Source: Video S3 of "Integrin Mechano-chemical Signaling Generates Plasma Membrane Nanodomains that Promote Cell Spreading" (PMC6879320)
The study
The authors ask how integrin binding to its ligands affects the nanoscale organisation of GPI-anchored proteins (lipid-anchored proteins of the outer membrane leaflet), and whether this organisation matters for what integrins do in the cell. They use cultured cells, inhibitors and mutants.

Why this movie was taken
It compares two Chinese hamster ovary (CHO) cell lines after they are detached and re-plated on fibronectin, an integrin ligand. Left panel: wild type (WT). Right panel: a double mutant lacking PGAP2 and PGAP3, enzymes that remodel the lipid chains of the GPI anchor from unsaturated to long saturated ones. The images are greyscale with no fluorescent marker mentioned; they appear to be phase contrast, as in the paper's spreading assay, but the file has no descriptive caption. The printed clock runs from 0 to 62 min over 63 frames, so about 1 min per frame. Scale bar 50 µm in each panel.

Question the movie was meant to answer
How do the shape, area and edge of the cells change over the first hour on fibronectin, and do the two cell lines differ?

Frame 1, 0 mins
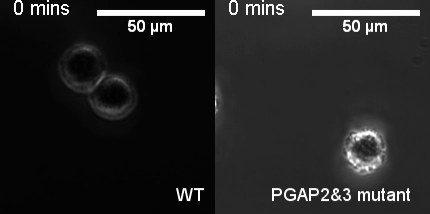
CHO cells settling on fibronectin must turn from suspended spheres into flat, anchored cells, and integrins start that change. In other work on adherent cells, ligand-bound integrins recruit talin and vinculin and signal through Src and FAK to Rac and RhoA. Branched actin then pushes out a lamellipodium, while myosin pulls on new adhesions and tests their hold. GPI-anchored proteins have no cytoplasmic domain, but their long saturated chains can couple across the bilayer to inner-leaflet lipids and, through these, to cortical actin. Without PGAP2 and PGAP3, the anchors keep an unsaturated chain, which should weaken that coupling. The movie therefore tests whether spreading suffers when integrins and fibronectin are present but GPI-anchor remodelling is not.

At time zero neither line has spread. Two WT cells, each about 20 µm across, are round and pressed together along a short flattened contact; they may be recent sisters or simply stuck together. The mutant cell is a similar sphere, with a second one barely in view, and none extends a lamella over the substrate. Cortical tension probably still holds them round. The mutant's rougher rim could be blebs or folded spare membrane, but focus and contrast differ between panels, so I would not call it a phenotype.

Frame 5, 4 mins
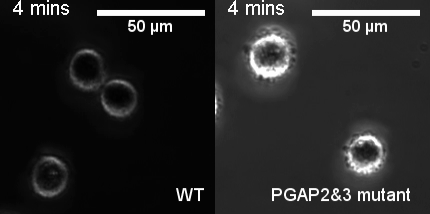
Cells of both lines are still landing, and none has begun to spread. One new cell has come into each field, and the mutant arrival moves about 30 µm between 3 and 4 min. CHO cells crawl at roughly a micrometre per minute or less, so fluid must be carrying it, and its integrins have not yet formed a hold that resists flow. The WT newcomer also shifts by several micrometres. The first mutant cell and the WT pair stay almost in place, consistent with early fibronectin tethering, though weak settling would look the same.

The WT pair's flattened contact narrows almost to a point, but their centres stay about 20 µm apart. Their outlines sharpen and shrink, so a focus change probably explains this, and my earlier 20 µm diameter was probably slightly too large.

Both mutant cells have small knobs around the rim, probably blebs or folded reserve membrane. Seeing them on a second cell makes a real surface feature likelier, but the unequal contrast still prevents comparison with WT.

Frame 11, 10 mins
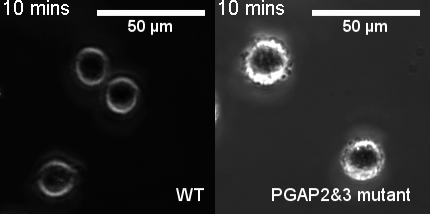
The WT cells are probably starting to break their round symmetry, while the mutants remain spheres with a restless surface. The lone WT cell, slightly elongated along one axis at 4 min, widens across it, and from about 8 min one side draws into a blunt point with a faint thin margin beyond the rim. This is probably a first lamellipodium, pushed out where integrin signals have raised Rac activity and branched actin. One paired cell also gains a small corner by 10 min. Neither counts as spreading yet, because the rounded bodies have not flattened or clearly enlarged.

The mutants' rim knobs change in number and position within a minute, which favours blebs over fixed folds. Blebs form where membrane detaches from the cortex, so weaker coupling could contribute, but freshly detached cells also bleb normally.

Both mutants shift together by about 3 µm, keeping their spacing, so this is probably stage drift. The newcomer now seems to be held in place, although weak flow would leave it there too.

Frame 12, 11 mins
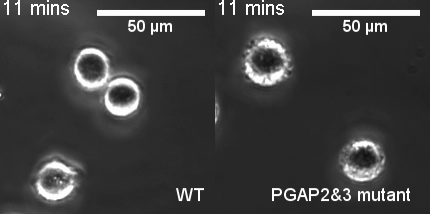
The lone WT cell still holds only a thin margin on one side and has not begun to spread, while its neighbours and both mutants remain round. The WT image brightens abruptly as a whole, which is imaging and not biology, but it reveals a thin margin 3-4 µm beyond the cell body, over the blunt point. The margin was faintly present at 10 min at about the same distance, so this minute brings no clear advance. It is probably a small lamellipodium, and whether integrin adhesions hold it is not yet clear. The paired cells have faint concentric optical fringes, but this arc is one-sided and follows the distorted rim, so a fringe alone is less likely.

The small corner on the paired cell has nearly gone, so it was at most a brief protrusion.

With brightness now closer between panels, the WT pair's rims look smooth and the mutants' knobbly. That makes a real surface difference likelier, though so few cells cannot tie it to lost GPI-anchor remodelling.

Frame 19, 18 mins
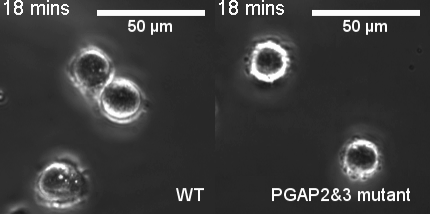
Two of the three WT cells have now started to spread, while the third and both mutants remain round. The lone WT cell first rounds up at 12-13 min as its thin margin fades, so its early protrusion was a failed attempt. Between 14 and 16 min it widens, reaching about 24 µm by 18 min from roughly 19. Its bright phase rim dims on the widening side and internal granules become visible, as expected when a sphere flattens. Probably enough ligand-bound integrins now anchor branched actin to hold the protrusion against cortical tension.

The upper paired cell extends a lamella from its base from about 14 min, later reaching alongside its neighbour. The lower one gains only a thin outer margin by 16 min and small projections at its free edge, and focus may add to that double rim; its body stays round and bright-rimmed.

The mutants keep their bright rims, and the upper one's knobs thin out at 14-17 min before new ones appear. Their outlines look slightly smaller, probably from focus. The lag fits weaker integrin-driven protrusion, but two cells cannot show that, and one WT cell shares it.

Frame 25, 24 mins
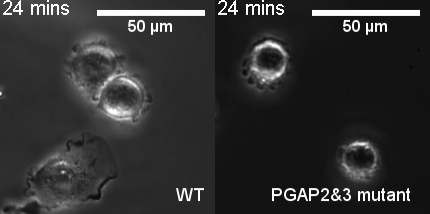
The lone WT cell has passed from hesitant protrusion to rapid spreading. A thin lamella emerges as two lobes by 20 min and becomes one continuous sheet as the gap between them fills by about 22 min; in other fibroblast-like cells, anisotropic spreading also starts as separate lamellae with concave edges between them (PMC6310885). Its leading edge advances roughly 4 µm/min up to 20 min, then nearer 1-1.5 µm/min, about doubling the footprint to nearly 1,000 µm². Rac-driven branched actin, held by new integrin adhesions, probably powers this, with rising membrane tension and myosin pull slowing it. The dark, folded edges after 22 min are probably ruffles, where the sheet lifts. A ruffling fourth WT cell now touches its base, and the big sheet grows on the opposite side.

The upper paired cell loses its bright rim and flattens, while its partner stays round.

Neither mutant makes a lamella. The upper one carries 2-3 µm knobs clustered on one side for several minutes, either recurrent blebs or stalled protrusions. On that side its bright rim breaks up and granules show through at 24 min, probably the first flattening; the panel also darkens that minute, but a one-sided change is not display. Similar knobs on the WT pair weaken the earlier surface contrast, leaving failure to form a lamella as the clearer difference.

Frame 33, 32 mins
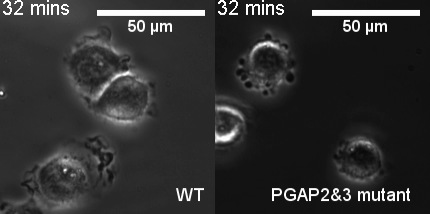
The lone WT cell's new lamella is being thrown into ruffles instead of gaining ground. From 25 min the dark fold spreads round the edge of the sheet, which draws back about 3 µm by 29 min, and between 29 and 31 min the fold thickens into a tangle of loops. The outer outline shrinks by less than a tenth and soon refills with ruffles, while the flat sheet behind them is narrower. Actin probably kept pushing where integrin adhesions were too few or too weak, so myosin and membrane tension folded the margin back. The folds seen at 24 min thus preceded a stall and partial withdrawal.

The lower paired WT cell now flattens, losing its bright rim between about 26 and 30 min and becoming angular. Its contact with its partner lengthens from roughly 13 to 20 µm, and the partner ruffles at its free edge.

The upper mutant is also flattening. A granular apron replaces the bright rim on one side, and its knob-bounded outline grows from about 24 to 27 µm across, roughly a third in area, at much the same time as the lower WT cell. Its knobs shrink by 29 min, then return as round swellings up to 4 µm, favouring blebs over stalled lamellipodia. The lower mutant's rim fades more slowly and it widens slightly. A third, very bright round mutant arrives by 28 min and still shifts, so it is probably barely attached.

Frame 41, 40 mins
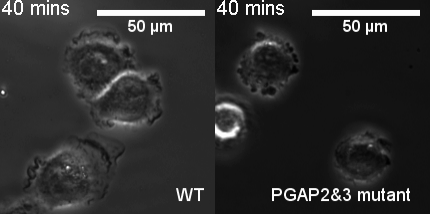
Both resident mutants are now flattening, so losing PGAP2 and PGAP3 does not block spreading here, but changes the edge that does it. In the upper mutant the body fills out to the ring of knobs as the rest of its bright rim fades to a crescent, while the outer outline gains little, from about 27 to 29 µm across. The knobs are large and dark at 37-38 min, then smaller and more numerous by 40 min. The lower mutant loses more of its bright rim, widens from about 22 to 26 µm and raises dark ruffles on one side from about 36 min, so ruffling itself is not lost. Neither makes a broad, thin lamella. The third mutant remains bright and round, but it arrived late.

The lone WT cell extends again: its tangled ruffles straighten into one fold by 37 min, and a thin sheet pushes beyond it by 39 min, taking the footprint past its earlier maximum. Actin protrusion probably never stopped, with newer adhesions now holding better. The WT pair extends ruffled margins along its free edges, while the shared contact stays free of them.

The missing lamella still separates the lines best; the delay is less clear, because the lower paired WT cell began to flatten about as late as the upper mutant.

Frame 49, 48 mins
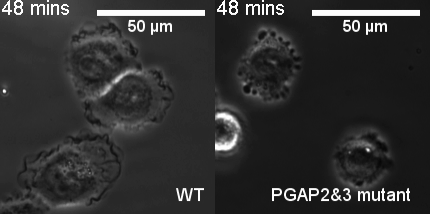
All three WT cells now have broad, thin margins, while only one mutant makes further progress. The lone WT cell's separate protrusions join into an almost continuous sheet around an oval footprint about 47 µm long. A thin margin passes its old fold at one end by 45-47 min, so adhesions probably now hold new membrane better against myosin pull. The lower paired cell's free edge advances about 5 µm over 8 min, with ruffles still rising and folding. These two cells now face each other closely: their margins come within 1-2 µm at 44-45 min, then separate slightly, so room between them is running out. Both paired nuclei become easier to see as the bodies flatten, but their shared contact barely lengthens.

The upper mutant lengthens from about 29 to 34 µm along one axis and loses most of its bright crescent by 47-48 min, which supports further flattening. One side of its edge becomes ragged around 43-45 min, but round knobs up to 4 µm then return, so blebs and a ragged, perhaps adhered edge probably alternate. The lower mutant keeps its one-sided ruffles without clear enlargement, and the late arrival, still round, shifts about 5 µm, suggesting weak attachment.

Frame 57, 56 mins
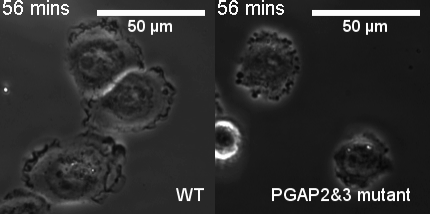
The lone WT cell and the lower paired cell have met: a thin margin from the lone cell reaches the other's edge by 51-52 min, and the two stay in contact. Growth also slows, and crowding is now one possible reason, because contact stops protrusion in many other cells (PMC4761371); a balance between actin protrusion and retraction is another. The lone cell keeps a length of about 47 µm but loses roughly 2 µm at one end while a thin sheet pushes out at the other from about 53 min. That sheet is folded by 55-56 min, and thick ruffles return along the upper edge, including beside the new contact, so touching does not silence the edge at once. The paired cells keep ruffling with little net growth.

The upper mutant nearly stops enlarging. Its 3-4 µm blebs give way by 55-56 min to mostly smaller, chained knobs, still without a broad lamella. Its footprint, about 700 µm², approaches that of a paired WT cell at about 800 µm², whose contacts limit spreading, so edge type separates the lines better than area. The lower mutant becomes angular as its one-sided ruffles sink to a row of small knobs, without widening; a faint bright crescent remains, so it is still thick. The late arrival shifts about 3 µm by 51 min and then slows, still round. A knobbed margin beside it suggests another mutant with a similar edge.

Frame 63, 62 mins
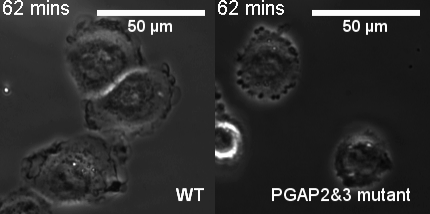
After an hour on fibronectin, the lone WT cell has stopped gaining area and its neighbours gain little, yet all keep rebuilding their edges, while the mutants stay smaller. At one end of the lone WT cell, folds gather into a pointed flap by 58-59 min and collapse into a compact dark knot; its length stays near 47 µm. A faint rounded sheet also appears from about 60 min where this cell meets the lower paired cell, nearly 20 µm from the knot, and which of the two makes it is unclear. The lower paired cell pushes out another thin lobe at its free edge by 62 min. Branched actin is probably still probing, even beside a contact, while myosin and membrane tension pull back whatever adhesions fail to hold.

The upper mutant's small chained knobs become in places fewer, discrete round bulges of 2-3 µm from 58-59 min, with little change in footprint, so its edge still alternates between the two. Pressure-driven blebbing probably persists where sheet-forming actin should dominate, consistent with weaker membrane-cortex coupling or integrin signalling. Low Rac alone is a poorer explanation, because Rac-deficient fibroblasts spread without lamellipodia yet do not bleb noticeably (PMC3817791). The neighbour's visible margin is similarly beaded. The lower mutant and the round late arrival barely change; with so few cells, the contrast remains suggestive.

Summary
Suspended CHO cells meet fibronectin as tension-held spheres. In other work, ligand-bound integrins signal through Src, FAK and Rac to branched actin, while myosin and membrane tension resist spreading. Remodelled GPI anchors are thought to aid this by coupling the membrane to cortical actin.

Here, both lines are still round at 11 min, the lone WT cell having only a thin, transient margin. It widens from 14-16 min and sends out a broad lamella by 20-24 min, doubling its footprint. The sheet folds into ruffles by 29-31 min with under a tenth of its area lost, and the cell extends again to about 47 µm by 48 min. The paired WT cells flatten one after the other between about 18 and 32 min. By 51-52 min the lone and lower paired cells touch; WT edges then fold and re-extend with little net growth, from crowding, a balance of protrusion and retraction, or both.

The upper mutant begins to flatten on one side at 24-26 min, the lower one by about 28-32 min. The upper reaches about 34 µm and 700 µm² with a bleb-like rim; the lower becomes angular, about 26 µm wide, with one-sided ruffles that later subside.

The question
The movie answers partly. WT cells change from smooth spheres to broad, flat cells with thin lamellae and ruffles; the mutants cover less area and never form a broad lamella. The 48 and 62 min frames show the difference in edge best. Final areas are roughly 900-1,200 µm² for the three WT cells and 500-700 µm² for the two spread mutants. Timing separates the lines less well: the lone WT cell is far ahead at 24 min, but the lower paired WT cell starts to flatten about when the upper mutant does. The study's companion fluorescence movie supports the contrast: by 5 min after touching down the WT cell covers about 640 µm² and a rescued mutant about 410, while the mutant's contact creeps to about 120 µm² by 15 min. Few cells, uneven focus and display, neighbours and different landing times leave this movie suggestive. Nothing here reports nanoscale organisation, integrin activity or the cause of the defect.

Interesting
First, the upper mutant keeps round knobs of 2-4 µm along its edge even after flattening (48, 62 min). They are probably blebs, suggesting weak membrane-cortex attachment; low Rac alone fits less well, because Rac-deficient fibroblasts lack lamellipodia without blebbing noticeably (PMC3817791). I am moderately sure of blebs, much less of the cause. Membrane and F-actin markers, myosin inhibition and the rescued line filmed in the same way would test this.

Second, the lone WT lamella turns to ruffles and then extends again (24-48 min) while the outline hardly shrinks. Early adhesions may have been too weak for myosin pull, so actin kept polymerising into folds. The folding is clear, but it is one cell and the mechanism is a guess. Imaging paxillin and actin at different fibronectin densities would test it.

Third, the WT pair ruffles at its free edges while their long shared contact stays quiet (clearest at 48 min), yet the later contact with the lone cell still ruffles (52-62 min). A mature contact may suppress Rac locally, or the neighbour may simply block the substrate. The pattern is clear, its cause uncertain; a Rac biosensor, with cells touching either neighbours or inert barriers, could separate these.

